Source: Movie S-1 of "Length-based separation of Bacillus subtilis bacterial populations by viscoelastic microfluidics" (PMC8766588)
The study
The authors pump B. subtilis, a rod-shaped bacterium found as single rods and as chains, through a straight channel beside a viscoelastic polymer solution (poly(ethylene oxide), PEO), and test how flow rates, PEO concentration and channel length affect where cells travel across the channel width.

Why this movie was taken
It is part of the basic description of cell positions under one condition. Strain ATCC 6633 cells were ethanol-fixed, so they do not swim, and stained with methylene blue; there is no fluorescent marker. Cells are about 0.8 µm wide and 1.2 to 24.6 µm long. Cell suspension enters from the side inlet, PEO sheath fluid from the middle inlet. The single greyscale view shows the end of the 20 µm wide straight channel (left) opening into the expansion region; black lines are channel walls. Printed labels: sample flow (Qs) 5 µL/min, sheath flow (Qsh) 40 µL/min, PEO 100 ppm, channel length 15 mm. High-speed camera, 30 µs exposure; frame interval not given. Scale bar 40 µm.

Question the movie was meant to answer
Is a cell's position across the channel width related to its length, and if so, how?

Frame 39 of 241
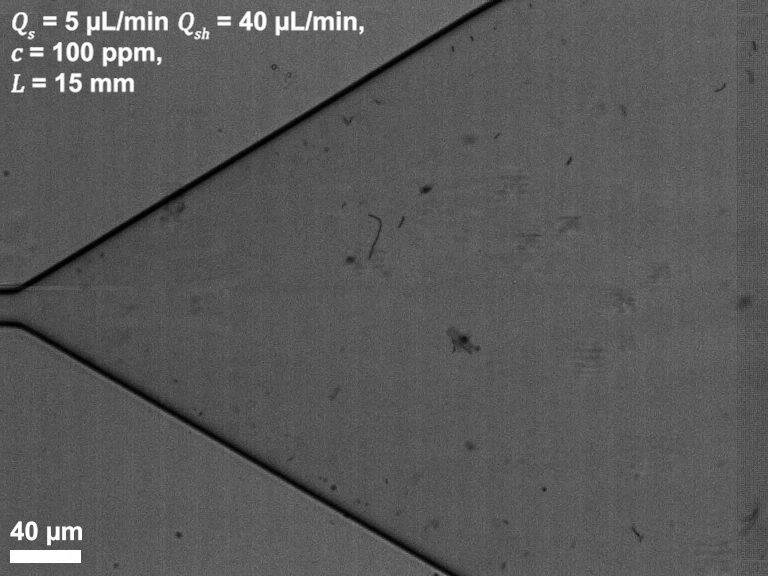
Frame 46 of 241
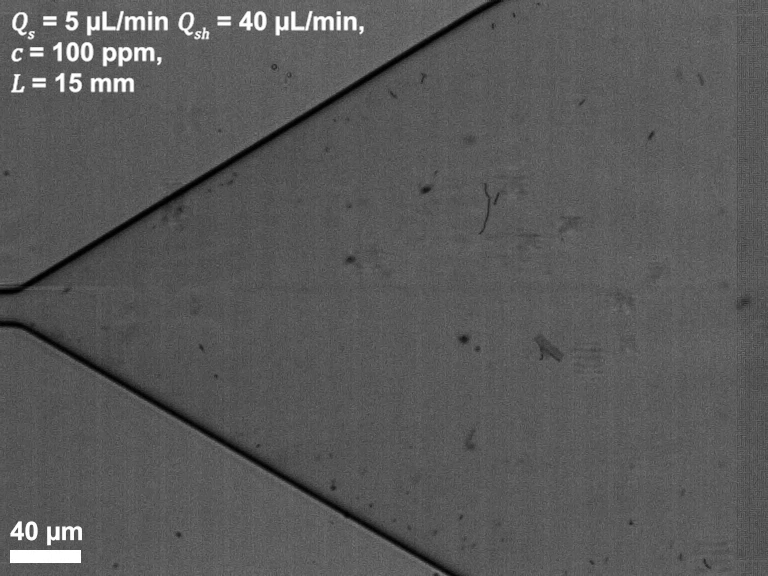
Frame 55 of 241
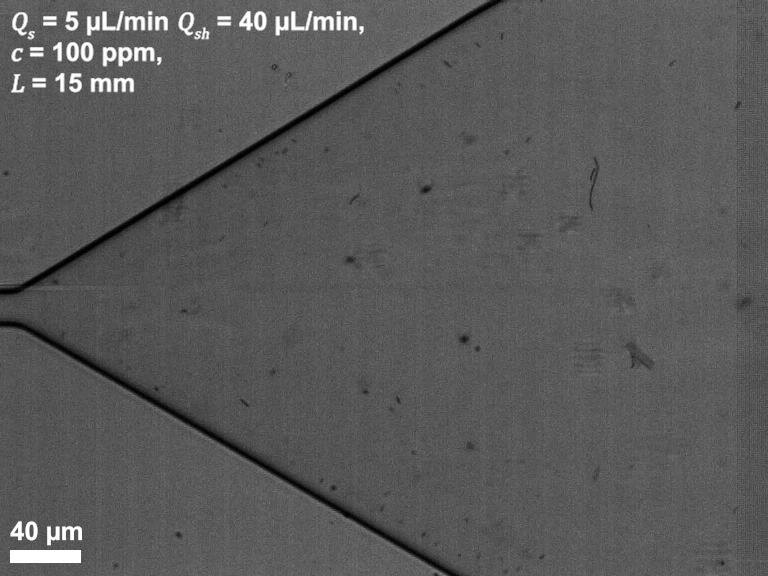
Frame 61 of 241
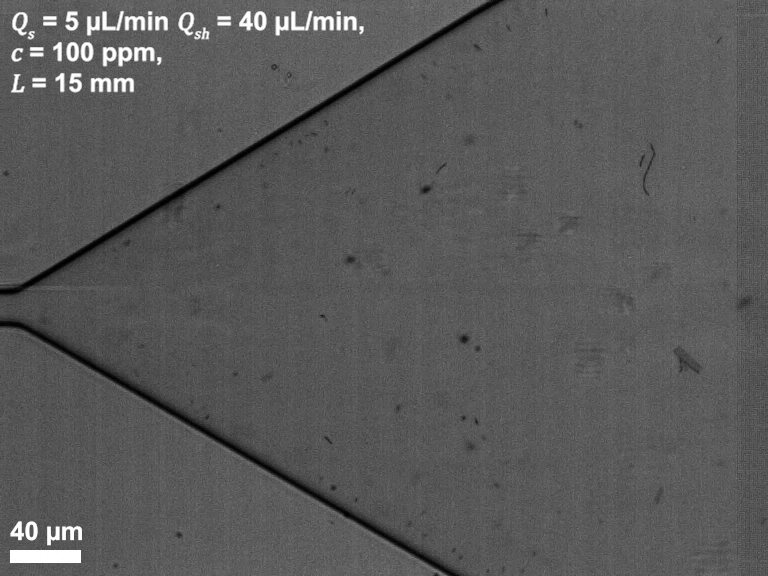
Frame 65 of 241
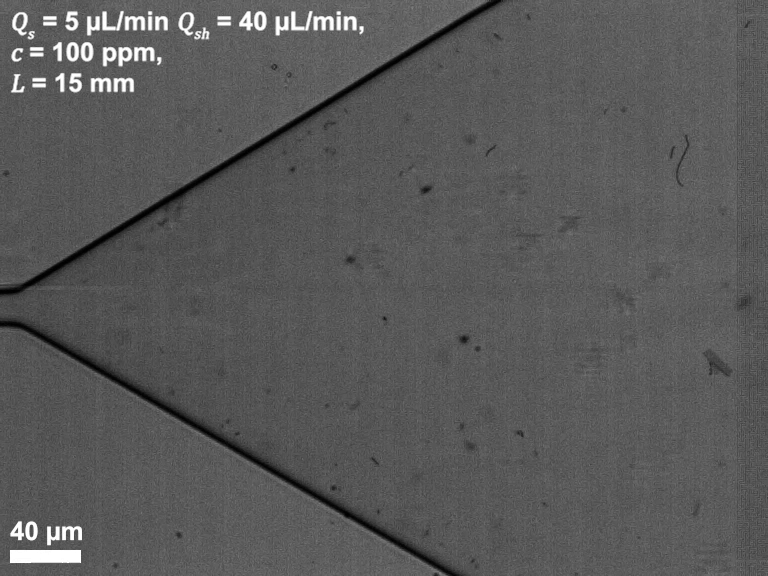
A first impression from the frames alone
In four recorded passings with clearly different lengths, the longer body overtakes the shorter. Frames: the 29 µm chain overtakes the 7 µm rod (39-61), the 15 µm chain passes the 11 µm one (124-154), a 10 µm body passes a compact cell (by 184), and an 8-9 µm rod passes a 6 µm rod (199-214). None visibly catches. The notes explain each passing by depth, but the shared direction is not explained. Inference: longer bodies may also focus toward mid-depth, where fluid is fastest, so length sorting would act in the unseen third dimension too. Four cases are few, and passings between similar short cells also occur.

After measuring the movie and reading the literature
Longer bacterial chains are seldom in slow fluid
The four passings of shorter bacteria by longer ones are real, but in this movie the shorter body is the passer just as often; in the crowded off-axis stream of the paper's three movies, however, only 1 of 48 bodies of 9 µm or more was clearly slower than its fastest neighbour, against 53 of 217 shorter ones, which suggests (depth was not measured) that length also affects position in the unseen depth direction.

Fixed Bacillus cells leave a narrow channel and fan out. The first reader saw four pairs in which a longer body passed a shorter one, and suggested that longer bodies also gather at mid-depth, where fluid is fastest. Depth was not measured, then or now, and all available movies share one flow condition.

The four passings are real. They are also a small choice from many. The file repeats 40 frames and omits one real frame in five; once corrected, 299 track segments could be followed. In 110 close passings the longer body was the passer in 50, and in 13 of 31 with a clear length difference. Overlaps break tracks, so I also compared speeds at matched angle and distance: length made no difference in this movie, though the pair test did detect a focus-speed link. The rule as stated is not general.

Part of the idea survives. In a device 50 µm deep, speed at one lateral place should mainly report depth (inference from flow theory). In the crowded off-axis stream, with each body counted once, 1 of 16, 0 of 16 and 0 of 16 bodies of at least 9 µm ran below 0.75 of the fastest neighbour in Movies S-1, S-2 and S-3, against 18 of 62, 22 of 79 and 13 of 76 shorter ones. Shuffling lengths among bodies at similar lateral positions gives p<0.001 after allowing for the choice of cut-offs. The starting movie alone does not reach significance (p=0.134), and fails with fainter detection (5 of 26 against 22 of 72) or a cut at 11 µm. Focus bias runs in opposite directions in S-2 and S-3, so it is unlikely to be the sole cause. In S-2 many long bodies are blurred beside crisp short rods, as different depths would give; a few may be clumps.

One result limits the claim. Seven long bodies near the axis are slower than seventeen further off it (5609 against 7135, p=0.0025): either they lie off mid-depth or the fluid is slower there.

All six figures of the source paper show lateral position or outlet counts, not speed or depth; its text names holography as a possible tool. Size-dependent focusing is well known; I found no report of depth sorting of bacteria by length. My view: the overtaking rule is selection. A narrower depth spread of long bodies in the off-axis stream is likelier than not, about 0.6. Holographic or astigmatic imaging, with length measured per cell, would decide.

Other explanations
(1) Chance choice of four passings among about 110: explains the overtaking rule (50/110 longer; no matched-speed effect), likelihood ~0.8 for that rule. Does not explain 1/48 vs 53/217.
(2) Focus bias: short blurred cells at the fast depth are missed, inflating the short slow share; faint smudges are visible in S-2. Against: S-3 has the opposite bias; fainter detection keeps S-2 and S-3 (p=0.004, 0.019) though not main (p=0.32); slow long bodies should be easily seen. As main cause ~0.15.
(3) Lateral speed gradient within the 8.5 µm neighbourhood. K changes steeply with angle and shuffles show a positive baseline (0.08), so it contributes; the observed 0.21 exceeds it. At 5.6 µm the effect stays in S-2 and S-3 and weakens in main. As main cause ~0.15.
(4) Steric exclusion of long bodies from floor and ceiling: not tested. ~0.1.
(5) For slow central bodies: off mid-depth, or a dip in fluid speed at the axis. One 3.4 µm cell at 10.5° was fast (K 7546), other short central ones were slow (K 4419-5614). Undecided; it limits any 'all long bodies go to mid-depth' reading.

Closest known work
Nearest opened: PMC8766588 (source): same device and cells, length-dependent LATERAL position; left as new is the speed/depth side. PMC8433399 (review, opened at keyword passages): viscoelastic focusing depends on particle size; its references list vertical focusing of cells by viscoelasticity with digital holography (Won Seo 2014, not opened); differs in not treating bacterial length in the passages I read. Not opened, abstract openings only: PMC11196675 (high aspect ratio elasto-inertial focusing), PMC7599618 (3D simulation by particle diameter and channel aspect ratio), PMC9781382 (rectangular channels). Searches on length-dependent speed of bacteria and on rods with holography gave no match; they cover only open titles and abstracts.

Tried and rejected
Tracking that ignored the dropped frames lost most central cells, replaced. Length-speed relation in main: none. 'Longer is faster' in S-2/S-3: in pairs but not kept, since tracks repeat in many pairs and it vanished after correcting for focus (in main the corrected correlation was even negative, -0.20, p=0.014). Mid-depth focusing of all long bodies: not kept. First slow-layer test (0.85 of the median, 0/15, 0/21, 0/18) and the segment-level one (1/16, 1/22, 0/19) counted fragments of one body separately; replaced by the merged count.

